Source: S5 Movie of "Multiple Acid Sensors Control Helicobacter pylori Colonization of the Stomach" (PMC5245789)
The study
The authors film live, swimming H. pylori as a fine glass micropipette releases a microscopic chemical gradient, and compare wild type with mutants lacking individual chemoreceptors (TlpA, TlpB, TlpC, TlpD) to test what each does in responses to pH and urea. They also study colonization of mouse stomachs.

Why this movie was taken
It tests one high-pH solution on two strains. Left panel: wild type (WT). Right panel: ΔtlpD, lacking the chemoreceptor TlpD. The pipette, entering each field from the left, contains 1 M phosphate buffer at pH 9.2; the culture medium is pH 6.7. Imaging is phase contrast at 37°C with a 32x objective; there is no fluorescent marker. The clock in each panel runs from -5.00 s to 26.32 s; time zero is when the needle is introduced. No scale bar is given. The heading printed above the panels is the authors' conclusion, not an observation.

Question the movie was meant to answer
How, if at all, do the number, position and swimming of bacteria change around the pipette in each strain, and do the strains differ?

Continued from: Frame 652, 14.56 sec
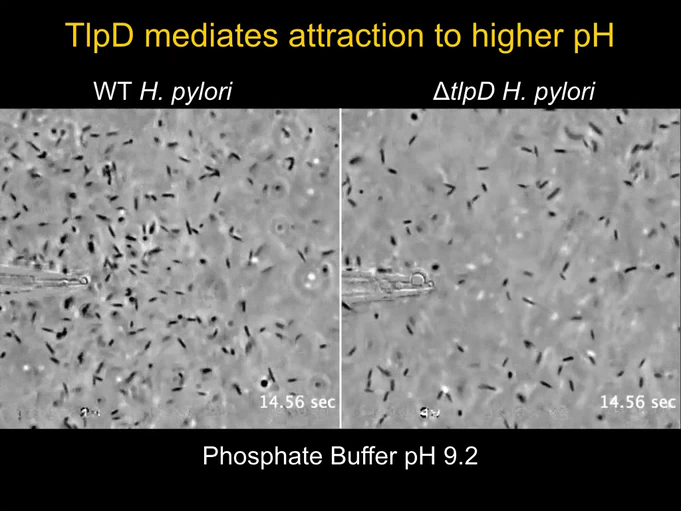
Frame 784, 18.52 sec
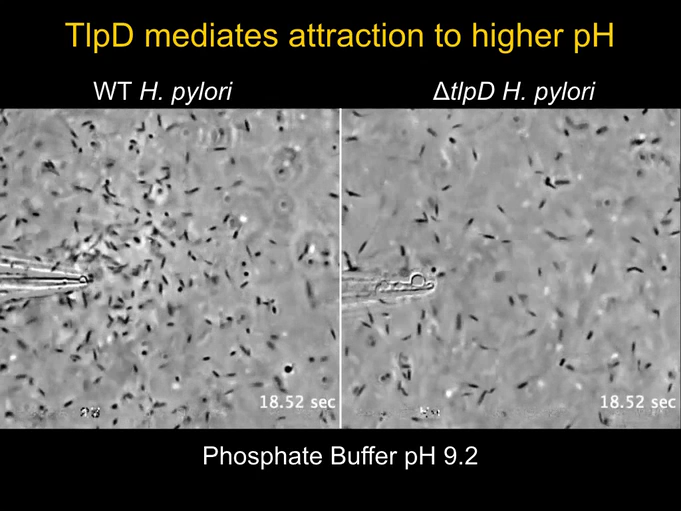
Wild-type cells keep renewing the crowd without enlarging it: the area covered by in-focus cells, which had been climbing since the first seconds, stays nearly level through this interval. Within the crowd the cells keep moving. About two seconds in, many rods form a loose arc above and beyond the opening with a thinner pocket inside it. Over the next second or so the crowd becomes densest above the tip and rods refill that pocket, and by the end they are densest just above and ahead of the tip, while the far side of the field is sparser. This is a redistribution rather than a tightening, since the density around the tip hardly changes overall. Blurred cells among the sharp ones suggest the gathering also extends in depth. Rods remain variously oriented, and the dark ringed body drifts slightly away from the needle, so biased reversals still explain retention better than flow.

ΔtlpD cells stay motile and spread out. Rods swim below the shaft and ahead of the tip at close to the density seen elsewhere, neither clustering nor leaving a lasting void, so the region that began sparse is slowly filling in and avoidance becomes less likely. Their needle fades again midway but is visible at the end, when the strain difference remains clear.

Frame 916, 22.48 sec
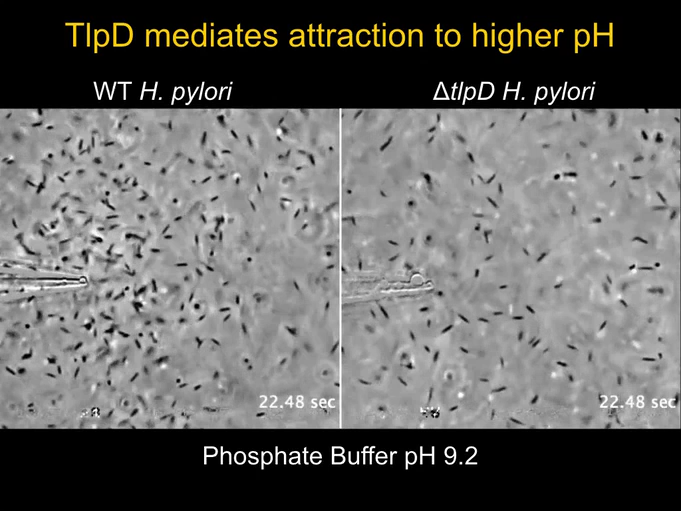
Wild-type cells resume adding to the crowd after a pause. The crowd is densest ahead of and above the opening at first, thins briefly close to the tip at about 20 s, then thickens again, including below the shaft, and ends spread above, below and ahead of the tip, with the far side still sparse. By the end in-focus cells cover about a tenth more of the field than at the start of this interval. Arrivals therefore still slightly exceed departures, although cells entering the focal plane could contribute. Rods still point every way, and the dark body, probably the same one, drifts slowly away from the needle toward the field edge, so the crowd persists against any weak outflow. Other work shows that H. pylori lacks the CheR/CheB adaptation enzymes; how cells keep responding while lingering here remains open.

ΔtlpD cells stay motile and dispersed. Several rods cross below and ahead of the tip without building a dense cluster, including when the needle is clearly visible again. The fluid around their tip, sparse at the start, now holds about as many cells as the rest of the field. That argues against avoidance, and could be ordinary mixing or a very weak response. The strong retention seen in the wild type is still missing, which best fits loss of TlpD function.

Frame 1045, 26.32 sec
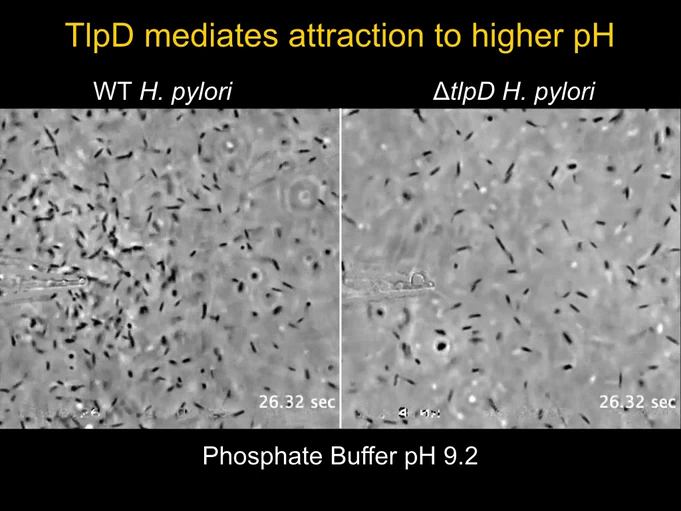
Wild-type cells end the movie still retained around the alkaline source. In-focus cells cover a nearly constant part of the whole field in these last seconds, which supports a roughly steady exchange. The fluid just ahead of the opening thins while rods crowd above and below it, then refills over the last second or so. Near the tip, cells are about three times as dense as before the needle, whereas the far side is not depleted, so many recruits probably came from other depths or beyond the field. Rods keep mixed orientations, and a ringed body on the far side drifts only a few body lengths, mostly sideways to the needle, so flow still cannot explain the crowd. Reversal control probably does, though single reversals remain unresolved.

ΔtlpD cells still cross the fluid ahead of and below their tip. They are now only slightly denser there than far away, so any response is weak. A dark, ringed body below that tip edges toward it and sharpens, probably a non-swimmer coming into focus rather than a recruit.

TlpD thus appears necessary for strong gathering here, but not for motility. Phosphate alone is an unlikely attractant: in the study's companion movie, wild-type cells gather at 1 M phosphate of pH 7.1 but leave it at pH 6.5. How TlpD contributes is open, since in reconstituted signalling complexes it did not appear to sense pH directly [PMC6715182].

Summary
*H. pylori* swims with polar flagella; from other work, chemoreceptors set CheA–CheY signalling, which controls reversals. From -5.00 s to about time zero, wild-type and ΔtlpD cells swam in mixed directions without gathering. Wild-type glare from about -0.8 s hid cells, but individual wild-type cells can be followed through the needle's arrival; a short break or jolt remains possible in the ΔtlpD panel near -0.50 s.

Wild-type rods passed the source at 0.58–1.66 s, probably began collecting several body lengths ahead of it by 2.80 s, reached the opening in numbers at about 4 s, and surrounded the tip by 6.64 s. The crowd grew through about 14 s, paused, grew slightly again near 21 s, then held level to 26.32 s, shifting around the tip as individuals changed places. Mixed orientations and slowly drifting bodies argue against flow. Cells probably reversed less while moving up the gradient and more when leaving, but reversals were not resolved. ΔtlpD cells stayed motile and crossed the fluid near their tip without building a dense group.

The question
Yes, the strains differ. Wild-type cells become about three times as dense around the tip as before the needle, above, below and ahead of it, while the far side is not depleted: compare 0.04 s with 6.64 and 26.32 s. ΔtlpD cells remain dispersed. The fluid around their tip began sparser than the rest of the field, stayed so to about 10 s, and slowly filled to about the density elsewhere, or slightly above it, by the end. That is no clear avoidance and at most a very weak gathering. Both strains keep swimming; speeds and reversal rates were not measured.

The movie answers clearly for position and relative number, but only partly for swimming and mechanism. It supports a TlpD requirement for strong gathering here. Alone it cannot separate pH from phosphate, but in the study's companion movie wild-type cells gather at 1 M phosphate of pH 7.1 and leave it at pH 6.5, so pH probably sets the direction of the response; ΔtlpD was not tested in that movie. This movie shows one field per strain, without complementation or proof that both pipettes delivered equally.

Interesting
1. The wild-type crowd persists while its densest part moves (6.64–26.32 s). This could reflect continual overshoot and return, notable because *H. pylori* lacks CheR/CheB adaptation enzymes. Turnover: fairly sure; mechanism: unsure. Track single cells at high speed, comparing reversals up and down the gradient, including in cheV mutants.

2. Wild-type rods reach the opening at about 4 s without a lasting empty zone, despite the concentrated alkaline source. Dilution may keep exposure mild, or cells may tolerate brief exposure. Moderately sure there is no lasting exclusion; cause unknown. Map local pH with a ratiometric dye, then measure swimming and survival at matched pH and phosphate.

3. ΔtlpD cells neither gather strongly nor clearly avoid the source, yet purified TlpD signalling complexes did not appear to sense pH directly [PMC6715182]. TlpD may report an indirect internal effect, or its loss may weaken the other receptors' signalling, since TlpD helps place CheV proteins at the pole [PMC13001251]. Bead-like features at the ΔtlpD tip also leave unequal delivery possible. Low confidence in any explanation. Verify release with tracer dye, then test complemented, TlpD-only and multiple-receptor mutants, and a ΔtlpD response to another attractant.

